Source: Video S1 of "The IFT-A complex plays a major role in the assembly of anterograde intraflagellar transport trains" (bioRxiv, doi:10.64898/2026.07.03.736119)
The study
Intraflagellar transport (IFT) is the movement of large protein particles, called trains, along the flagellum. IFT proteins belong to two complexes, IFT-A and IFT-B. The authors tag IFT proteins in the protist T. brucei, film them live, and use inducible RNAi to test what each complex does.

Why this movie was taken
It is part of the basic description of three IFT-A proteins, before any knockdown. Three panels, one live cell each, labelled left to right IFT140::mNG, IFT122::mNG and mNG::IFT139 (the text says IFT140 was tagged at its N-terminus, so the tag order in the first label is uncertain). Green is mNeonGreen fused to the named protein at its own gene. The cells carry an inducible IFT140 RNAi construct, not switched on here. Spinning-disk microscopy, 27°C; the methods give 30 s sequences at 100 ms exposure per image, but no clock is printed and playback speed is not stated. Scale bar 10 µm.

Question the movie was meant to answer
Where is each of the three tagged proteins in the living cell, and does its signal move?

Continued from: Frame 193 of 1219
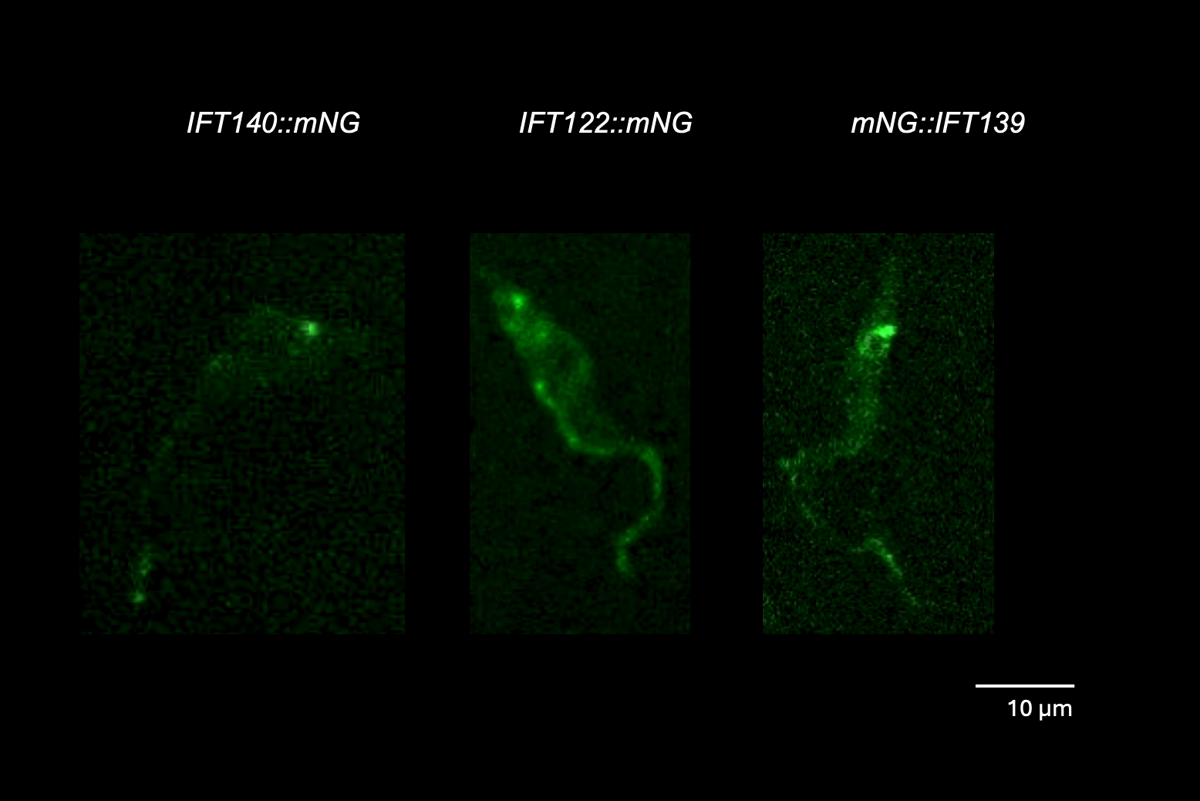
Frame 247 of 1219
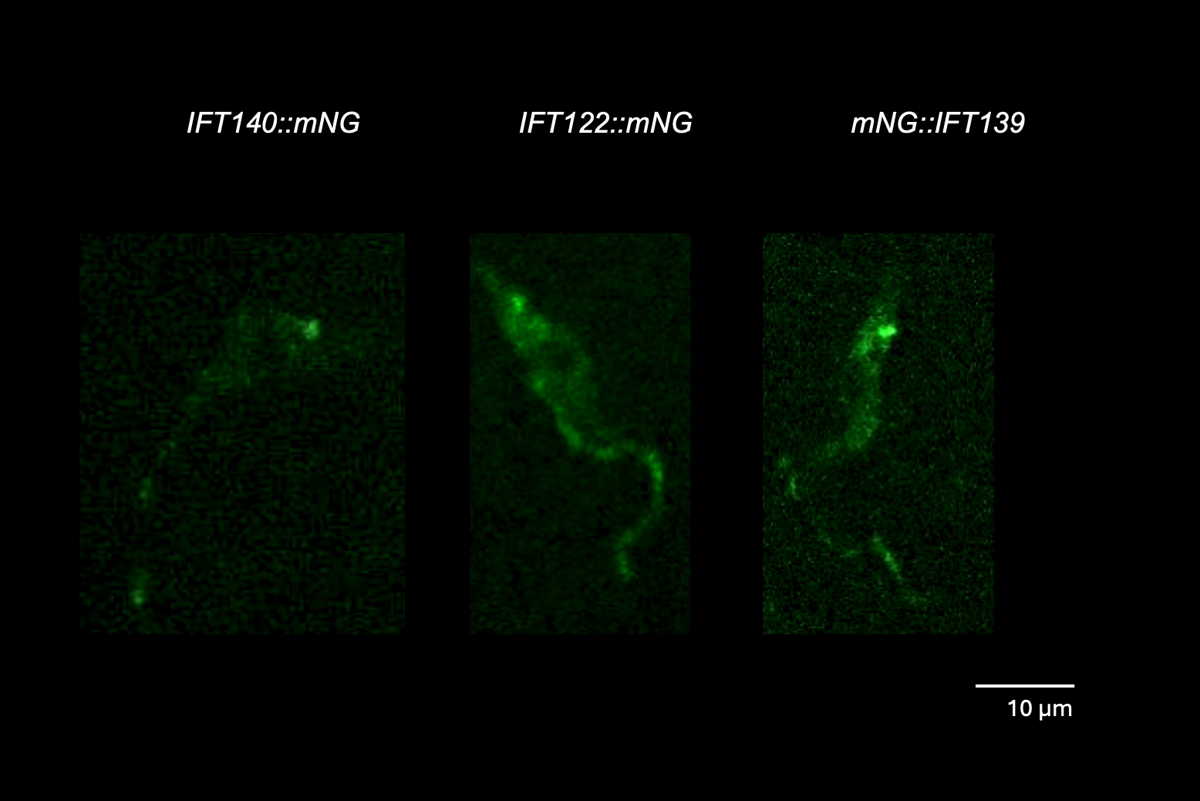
IFT140 is now delivered to the flagellar tip. The patch that was closing on the tip focus merges with it, leaving the focus elongated and roughly a quarter brighter at about frames 223-241, then compact again without lasting gain. Behind it the distal flagellum is nearly empty, while the next train, followed up the flagellum by about 5 µm, ends some 11 µm short of the tip. Disassembly or return could keep the tip pool from growing, and bleaching would also lower it, but no returning train is resolved. The basal focus persists, with an anterior arm that flickers.

IFT139 gives its clearest trains so far. Two beads run about 6-7 µm tipward along the arc one behind the other, while a brighter train behind them moves more slowly, by about 2.5 µm, round the bend in the cell body. The arc barely changes shape, so this is anterograde transport rather than bending or flagellum coming into focus.

IFT122 remains nearly continuous, with beads beside the cell body but no clear net movement. Its distal spot returns each time the flagellum kinks, again implicating shape or focus for that spot.

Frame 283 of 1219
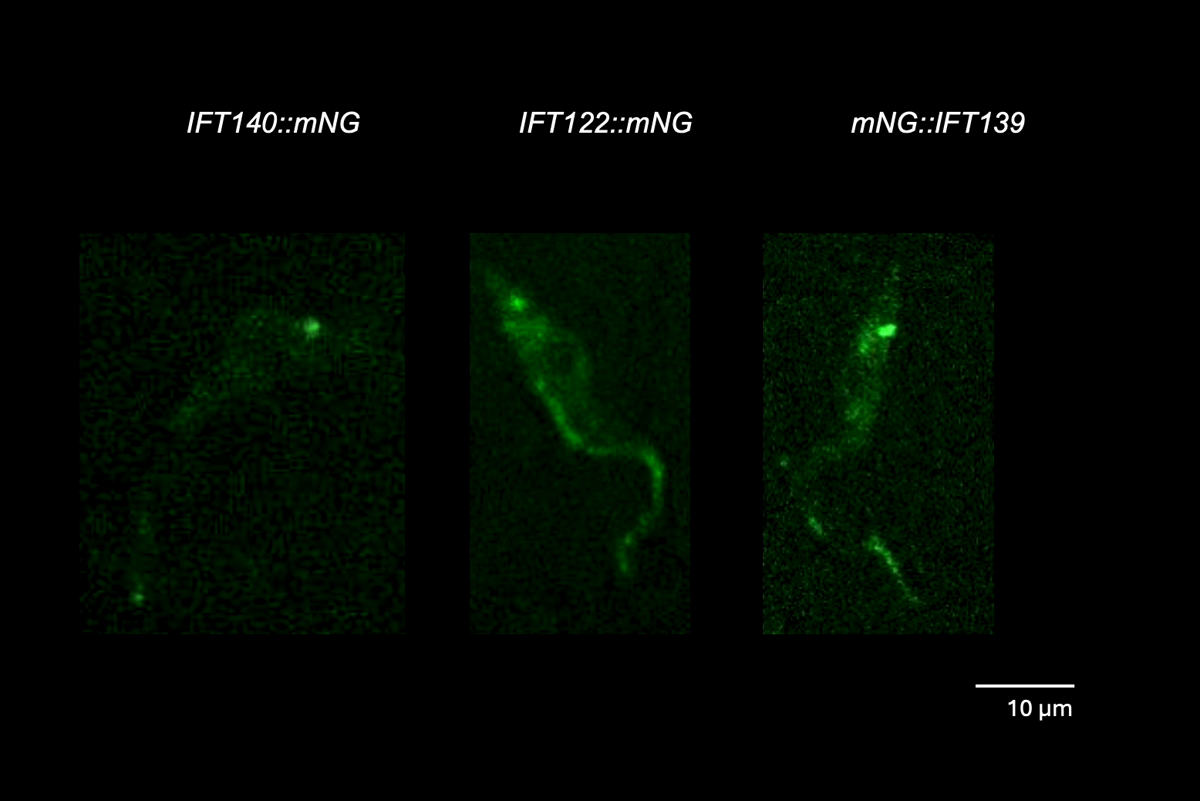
IFT139 trains keep moving tipward, and one can now be followed almost continuously. The elongated bead that had rounded the bend in the cell body advances along the arc in small, regular steps, covering about 4-5 µm while the arc holds its shape. It moves about twice as fast here as it did at the bend. Such steady, one-way travel fits processive anterograde transport, probably by kinesin-2. Ahead of it, the earlier beads reach the distal streak as its hooked end strengthens, so they have probably arrived there. A weak spot left at the corner stays put; it lies more than 1 µm outside the line of the flagellum, so it is a static deposit or something beside the cell rather than a stalled train.

IFT140's free-flagellum train becomes more diffuse but moves on about 2.5-3 µm, while a longer, fainter train follows it off the cell body. The basal and tip foci remain, and flagellar, basal and cytoplasmic signal have all weakened together, as bleaching would cause, so fewer trains cannot be concluded.

IFT122 stays continuous along its attached and free flagellum, without clear movement; closely spaced trains would look the same.

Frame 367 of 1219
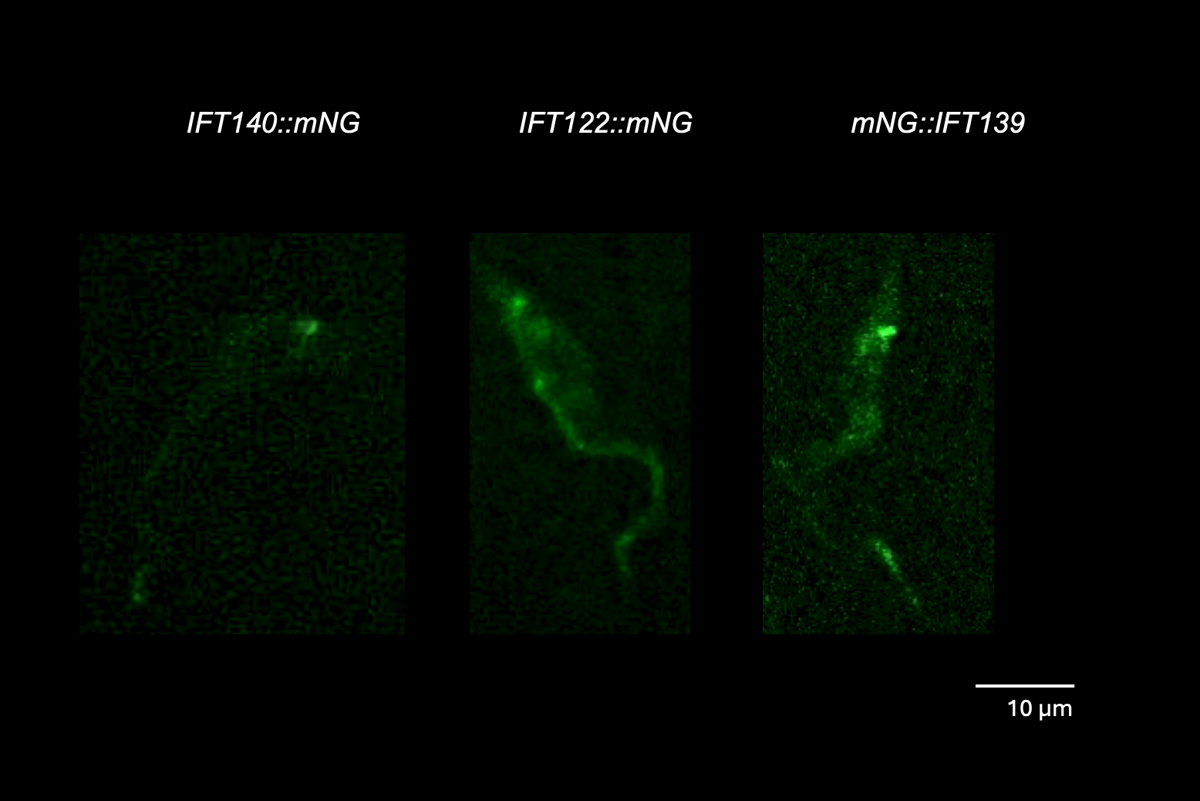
IFT139 now completes a delivery into the distal flagellum. The elongated train followed along the arc keeps moving tipward, bridges the last gap and joins the near end of the distal streak as a hook. The hook then shortens into the streak, leaving the arc behind nearly empty. This makes one continuous flagellum the firm reading, and the hook, at least this time, is arriving train material rather than flagellum coming into focus. The streak's proximal half ends compact and bright, perhaps the train continuing outward, though it cannot be separated from IFT139 already there. More IFT139 appears briefly round the bend in the cell body, and only a dim bead is seen farther along the arc.

IFT140's free-flagellum train travels about 6 µm closer to the tip, ending as a short extension just behind the tip focus, another probable arrival. A longer, dimmer train behind it advances about 6-7 µm onto the free flagellum. No return is resolved.

IFT122 also moves: a bead appears to leave the free bend and reach the distal kink about 7 µm on, where signal then lingers. It crosses fast, so intermediate positions are few, but anterograde transport is the likeliest cause. The other bright spots stay fixed.

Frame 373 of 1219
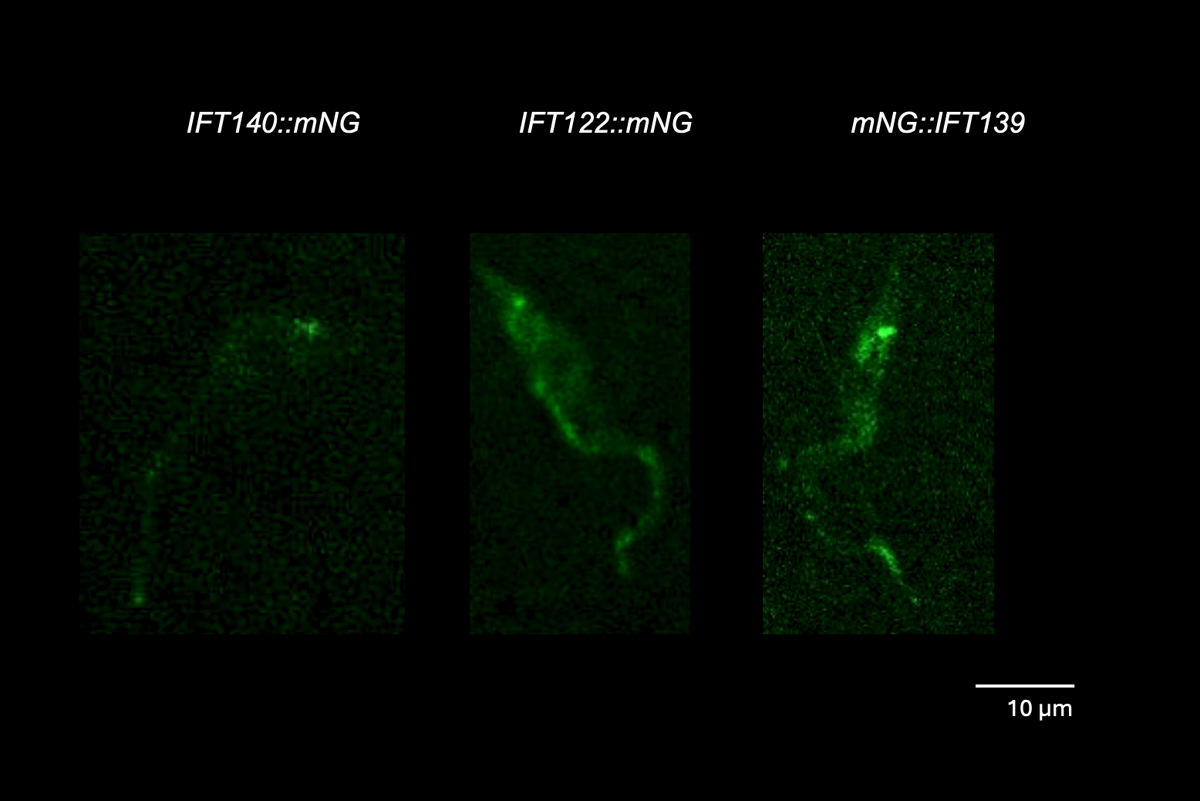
IFT140 and IFT139 both show train material midway along the flagellum. Each camera image is held for about six movie frames, so this is a single image step, too short for anything to have come from the base. IFT140's faint patch, about 13 µm short of the tip focus, sits at the front of the long train already moving off the cell body, and brightens without a jump. IFT139 has no such visible history: beads stand out on the arc leading to the distal streak, where only a dim bead had shown shortly before, and the hooked end returns. These are probably weak trains already on the arc that rise above the noise in this image, since steady trains cover less than 1 µm per image.

The basal pools and distal ends keep their places, so the transport route is unchanged. IFT139's second spot near the base brightens and joins the basal focus, consistent with loading, but one image could be flicker. IFT122 still lines its flagellum without visible movement in this step, while its cytoplasmic pool outlines the probable nucleus more clearly.

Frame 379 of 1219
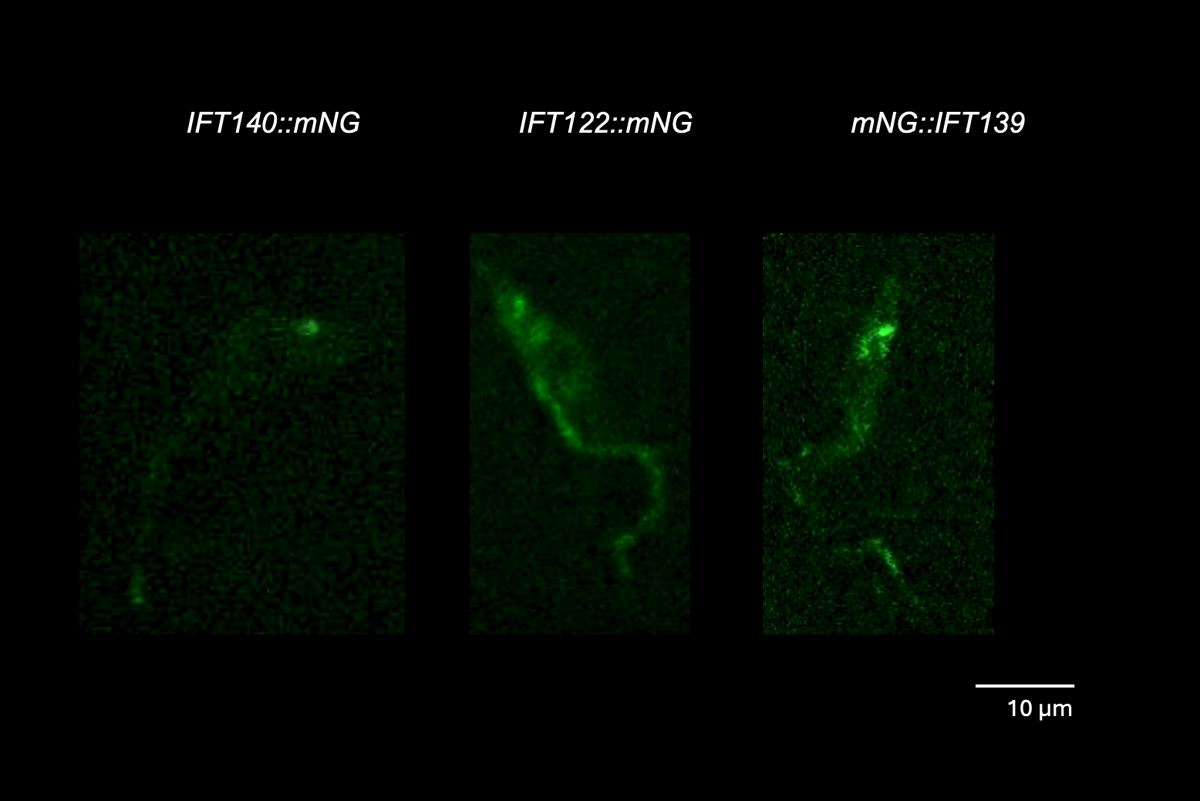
IFT140's long train holds its place about 12-13 µm short of the tip through this single image step, and it has not dispersed. Signal at the tip lengthens into a short streak reaching 2-3 µm back. Since a train had just closed on the tip focus, this is more likely its tail arriving than a train starting home with dynein, but one image cannot exclude either.

IFT139's beads on the arc give way to a streak about 2 µm nearer the cell, with faint signal nearer the hook. A single bead moving that far in one image, in either direction, would be several times faster than the steady outward trains. It is therefore probably a different, following train that has come above the noise, while the leading bead has dimmed. The distal streak dims, but its hook remains.

The basal pools stay put, with IFT140's more compact. IFT122's attached flagellar line becomes more even, and a second posterior patch stands out, perhaps cytoplasmic, without visible transport in this step.

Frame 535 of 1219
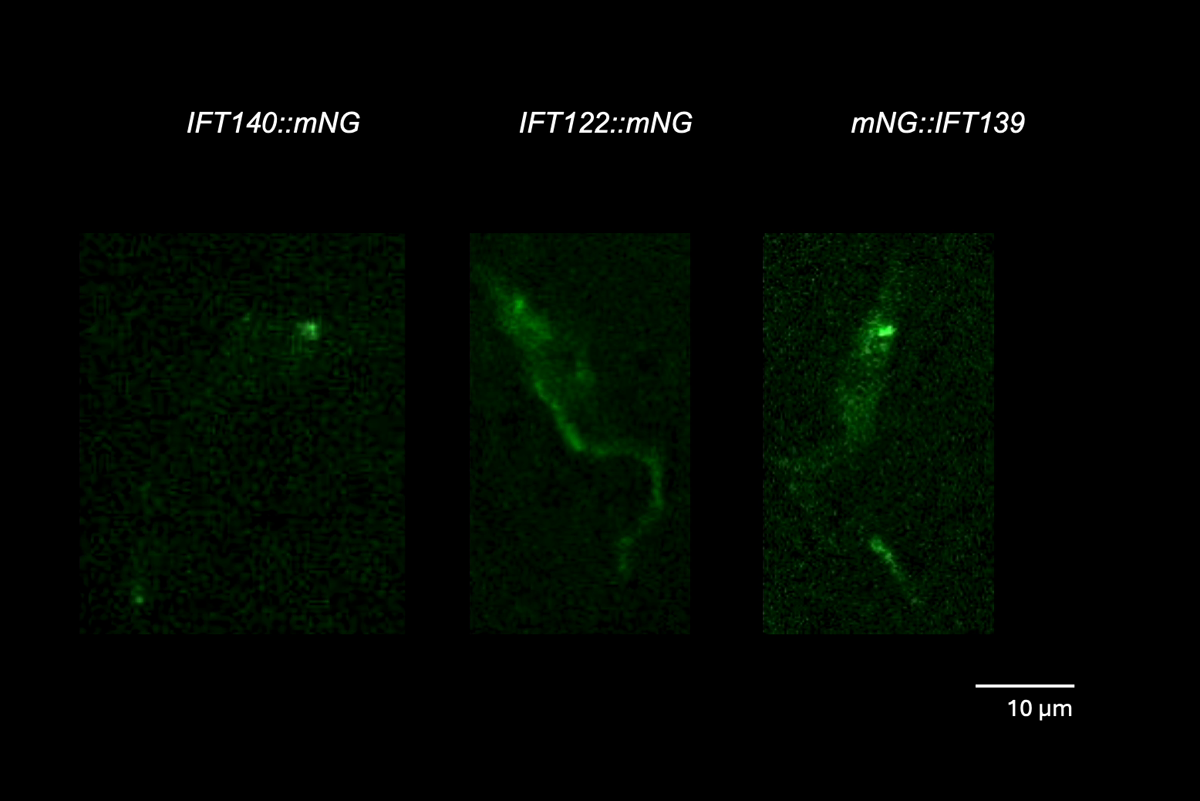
IFT139 trains now run one behind another round the loop of flagellum. A leading bead moves some 10 µm down the arc and joins the streak as a hook by about frame 450. A second train, clustered at the bend in the cell body at first, rounds it slowly, then crosses about 15 µm to reach the hook by the end. A third has just passed the bend, still faint. Each keeps to one direction and to nearly the same pace on the arc, so these are separate kinesin-2-driven trains launched in succession. By the end the hook has shortened and the streak's near end is bright, as after delivery. No return is resolved.

IFT140 makes another delivery: its long, dim train crosses the last 10 µm of the free flagellum and merges with the tip focus by about frame 500, with a shorter train behind it already on the free flagellum. The streak at the tip shortens and reappears, so release cannot be judged.

IFT122 alternates between beads and a smooth line; one bead beside the cell body creeps about 2 µm tipward. Its cytoplasmic, basal and flagellar signals dim together, probably from bleaching.

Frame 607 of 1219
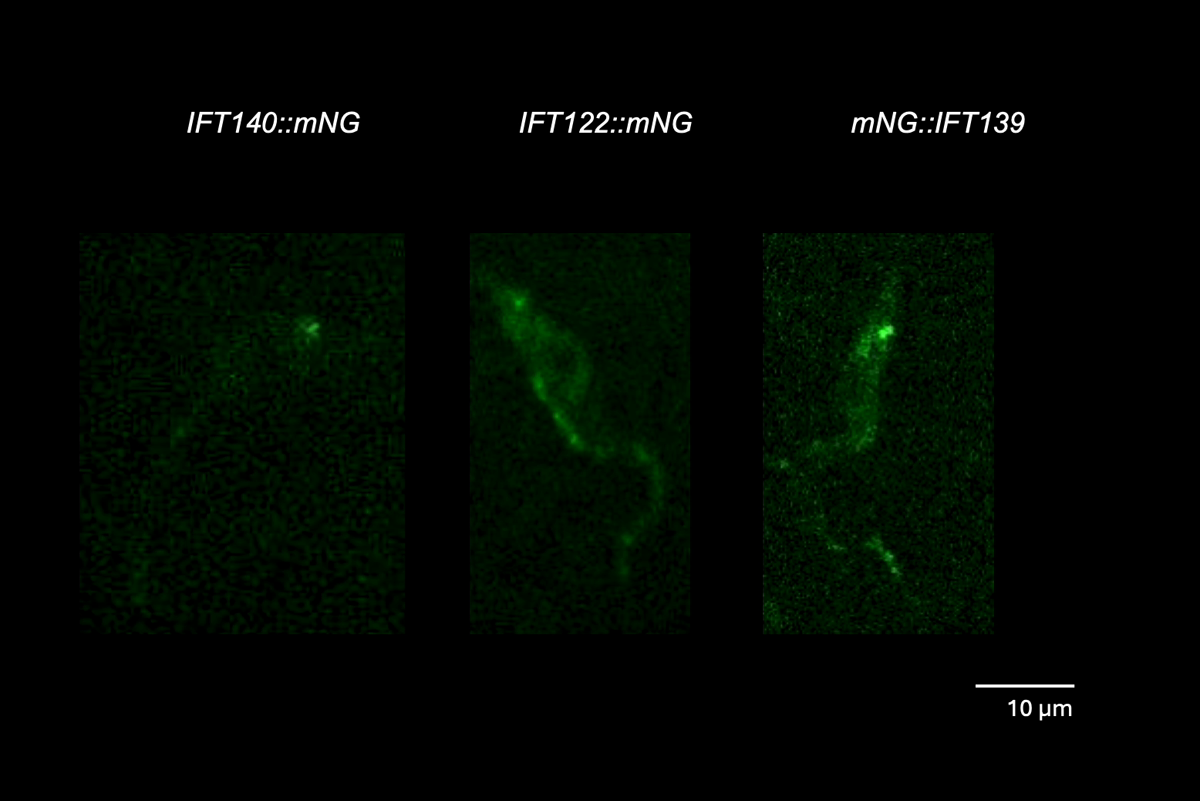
IFT139 sends another train through the loop, and this one can be followed for most of it. A bead just beyond the bend in the cell body becomes an elongated streak and moves down the arc to some 4 µm short of the hook. It covers about 8 µm at an even pace and the arc keeps its shape, again favouring kinesin-driven anterograde transport. Behind it a further train works along the attached flagellum to the bend, advancing about 2 µm, more slowly than the one on the arc. A spot at the corner stays put, but it lies beside the flagellum rather than on it, supporting a static deposit.

IFT140 trains are faint but still moving. One crosses about 7-8 µm of the free flagellum to within 4 µm of the tip, and another advances about 3 µm near the end of the cell body. The tip focus briefly gains an extension toward the cell, probably the approaching train, then looks dimmer, within the flicker of this weak signal.

IFT122 again resolves into beads, now also on the free flagellum, where one probably shifts about 4-5 µm tipward.

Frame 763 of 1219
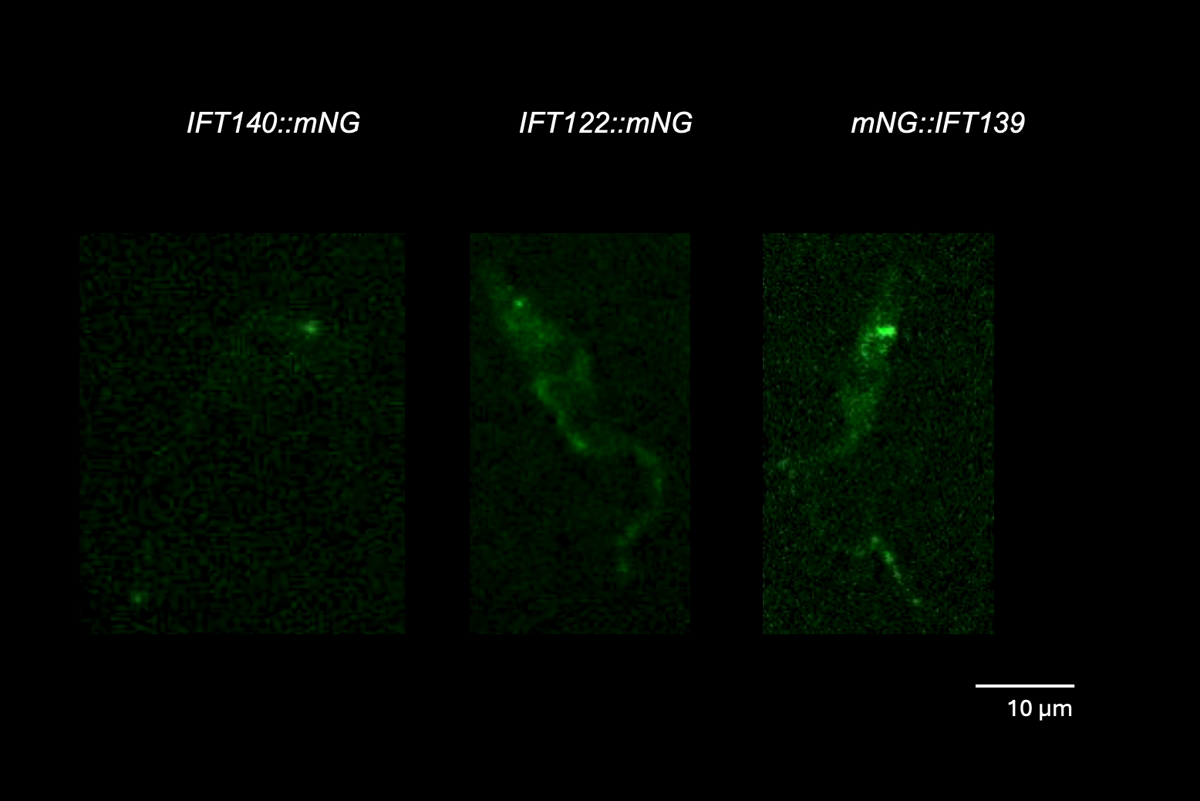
IFT139 trains now make one full delivery through the loop and bring the next almost to the hook. The train that had stopped short of the distal streak joins it as a hook by about frame 660, which later clears. Meanwhile the train at the bend in the cell body rounds it slowly, becomes elongated on the arc and moves steadily tipward until it forms the next hook. It covers roughly 14 µm, at about 0.4 µm per camera image round the bend and 0.6 µm beyond it, while the arc keeps its shape, fitting processive kinesin-2 transport. The small bead at the streak's far end brightens, but it has been present intermittently throughout, so it marks the flagellar end rather than a train passing through.

IFT140's earlier train reaches the tip focus early in the interval. The one behind it is followed for about 12 µm along the free flagellum, ending some 5 µm short of the tip, so IFT140 transport continues although bleaching makes it faint.

IFT122 shows two further tipward beads: one leaves the attached flagellum and advances about 5 µm, another shifts about 3 µm on the distal flagellum. Both are weaker than the IFT139 trains.

